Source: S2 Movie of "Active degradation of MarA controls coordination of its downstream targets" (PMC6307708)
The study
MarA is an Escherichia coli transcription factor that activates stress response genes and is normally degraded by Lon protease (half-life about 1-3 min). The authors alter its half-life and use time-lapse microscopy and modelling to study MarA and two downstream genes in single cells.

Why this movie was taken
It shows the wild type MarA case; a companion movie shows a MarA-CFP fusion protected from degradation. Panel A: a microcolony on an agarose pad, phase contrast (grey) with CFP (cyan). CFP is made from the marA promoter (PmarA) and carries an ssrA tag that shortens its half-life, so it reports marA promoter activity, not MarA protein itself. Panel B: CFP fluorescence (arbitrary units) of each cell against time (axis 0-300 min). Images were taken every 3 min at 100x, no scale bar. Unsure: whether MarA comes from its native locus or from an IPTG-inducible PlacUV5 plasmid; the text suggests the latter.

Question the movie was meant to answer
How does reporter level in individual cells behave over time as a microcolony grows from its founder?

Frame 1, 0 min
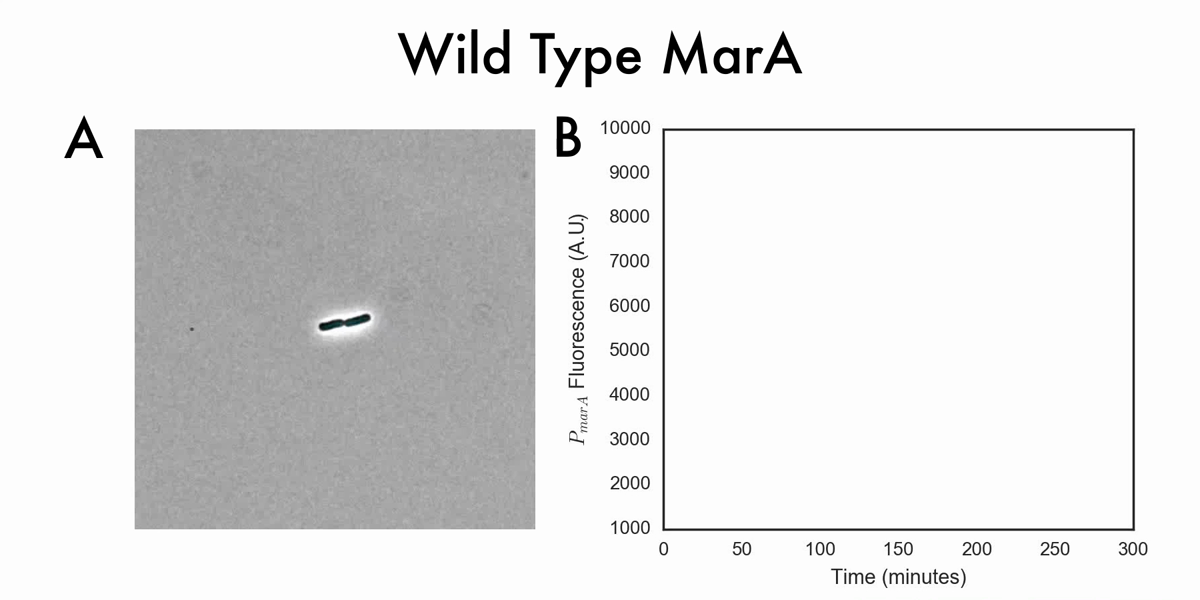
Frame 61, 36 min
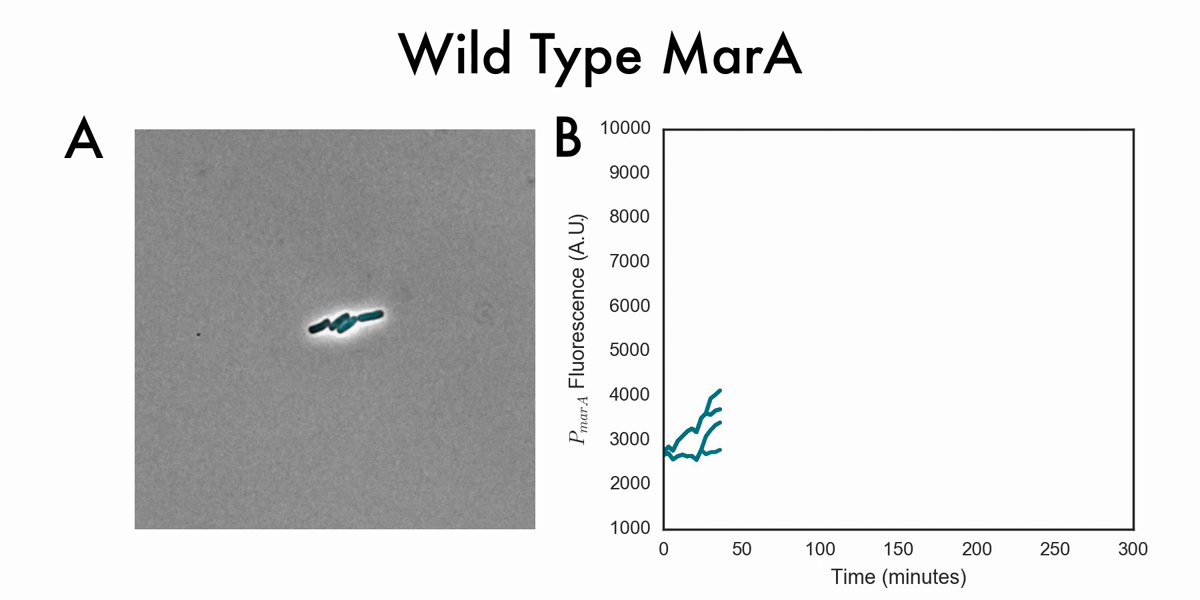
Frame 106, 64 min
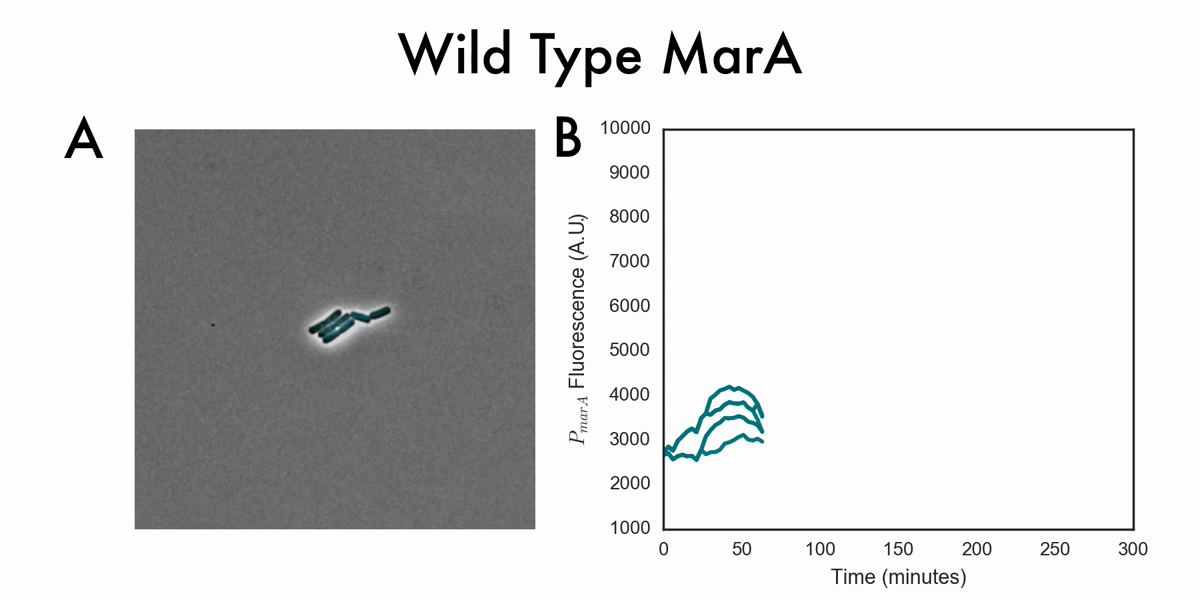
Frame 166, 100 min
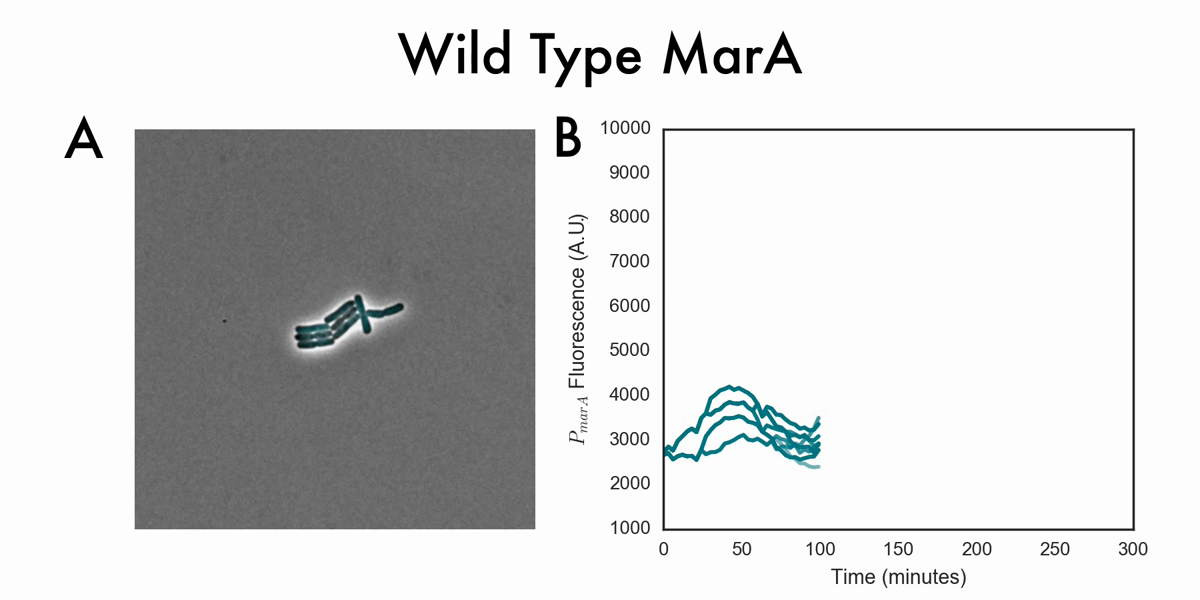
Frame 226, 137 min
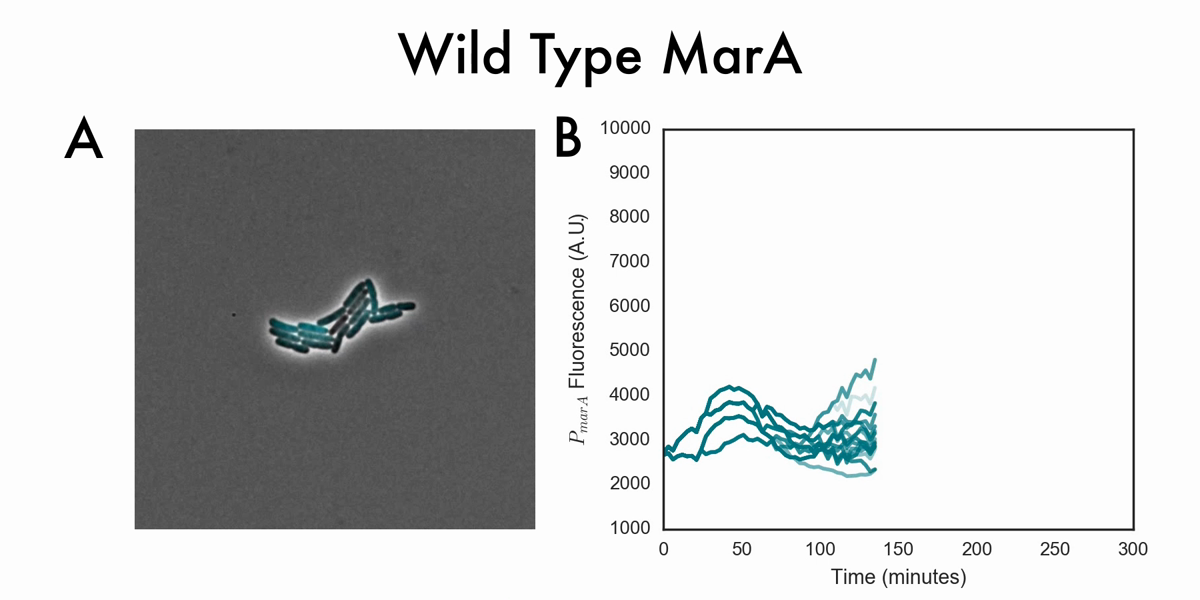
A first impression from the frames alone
The colony extends almost entirely from one end, while the opposite end stays put relative to a nearby particle. In the early close-ups the particle keeps a nearly constant distance (roughly 3.5 founder lengths) from the colony end farthest from it. The gap to the near end shrinks from about 2.6 founder lengths to about 1.5 by 100 min and to nearly zero by about 165 min. A free chain growing by uniform elongation should push out equally at both ends. The particle's steady slide across the view would then come from a crop centred on the colony, and a faint out-of-focus smudge appears to slide the same way. One-sided advance suggests that one end, perhaps an old pole, adheres to the pad or glass. Asymmetric polar adhesion is known in E. coli from other work. It could help explain the crescent shape and why one side became a long chain. Distances are by-eye estimates. After about 109 min the far edge is no longer made of the same cell, so the first 100 min are the strongest evidence.

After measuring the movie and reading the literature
Colony's one-sided growth is a drifting-marker artefact
In this one movie a bacterial colony seems to grow from only one end when judged against a nearby speck, but the speck slides over the background grain, taken to be the gel, and against that grain both ends have advanced about equally by the end of the measured period.

Not testable from this file: which features are fixed to the glass, and whether adhesins matter. What can be tested is whether the speck used as a landmark is fixed to the gel the cells grow on. It is not.

The first reader's distances are right. The far tip stays 175-184 px from the particle over about 100 min, while the near gap falls from about 128 to 68 px. In particle coordinates the tips move -101 and +2 px by 147 min, and growth is biased towards the particle at 39 of 48 time points.

The grey background carries a persistent fine grain. It shifts at most 1 px by 69 min and about 4 px by 159 min, while the particle slides over 45 px. I take the grain as gel: it lacks the finest scales present in independent noise and slowly contracts by 0.6-0.7% with slight rotation. In the companion movie a debris cluster moves with the grain and a dark spot slides over it. An imposed shift was recovered in 4 of 4 tiles.

Against the grain, the tips are at -10/+11 px at 21 min, -37/+38 at 120 and -53/+51 at 147. Strong bias in the claimed direction occurs at 0 of 48 time points. Growth is balanced in total but not at every moment: the right end leads at 21-84 min, when left-hand daughters slide side by side, and the left end catches up afterwards. The companion colony is at -49/+49 px at 135 min, later -58/+76.

Some evidence goes the other way. Measured against the out-of-focus smudges, growth is biased towards the particle at 31 of 48 time points. If the smudges marked a coverslip to which one end held, the claim would survive. But the particle and smudges part by 14 px, so they are not one rigid frame, and equal advance over the gel would be coincidence.

Later the particle's image overlaps the colony arm and reappears on its concave side. Its track under the cells is uncertain by up to about 5 px, so I do not claim it is undeflected. Where it sits, and what moves it, is untested; dust outside the cell layer combined with image registration is my guess.

Polar adhesion of E. coli under agarose is published (PMC5856753). All figures of the source paper were viewed and none tracks colony ends. Verdict: a correct measurement against a moving reference, most likely an artefact.

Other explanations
1. The right end is held to the coverslip, which slides under the pad with the markers (about 6%). For: the right tip stays within about 14 px of smudges and particle to 147 min; smudge-frame growth is left-biased at 31 of 48 points. Against: the first 21 min are near-symmetric in the smudge frame (-11.2/+9.8), and particle and smudges disagree by 14 px, so they cannot both be on a rigid coverslip. Near equality over the grain at 120-147 min would be coincidence. Not directly testable without a glass fiducial.

2. The grain is camera fixed pattern (about 3%). Against: band limit, contraction and rotation, decay, co-moving debris in S3.

3. The particle is debris carried in the cell layer (about 1%). Against: it moves over the grain from the first frames, far from cells, and overlaps cells. Small deflections not excluded.

4. Real temporary asymmetry in the grain frame: right end ahead at 21-84 min, left ahead at 84-147. Seen; the first is opposite to the claim and coincides with left-hand daughters lying side by side. Cause untested. It does not give lasting one-sided growth.

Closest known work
PMC5856753 (Duvernoy et al. 2018; opened in passages): E. coli between glass and agarose adheres more at the old pole, measured as centre shift per elongation (0 uniform, 0.5 fully polar), and this shapes microcolonies. Same: the proposed mechanism, geometry and measure. Differs: here the sustained shift disappears when the grain is the reference. Nothing is left as new biology.

PMC2818839 (not opened, abstract): E. coli daughters slide side by side on agar, like the left-hand rearrangement.

PMC11355451 (not opened, abstract): stage drift and frame alignment, the general class of artefact.

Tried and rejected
Particle and smudges as one rigid sample frame: rejected, their separation changes by 14 px. Grain as a codec remnant: rejected, it persists over 150 min while shifting smoothly and contracting. Grain as camera pattern: disfavoured. Automatic tracking of the particle through the colony locked onto cell edges; hand-seeded points at 177, 183 and 201 min are unreliable, so my earlier wording that it passes undeflected is withdrawn. The CFP shading test was inconclusive.

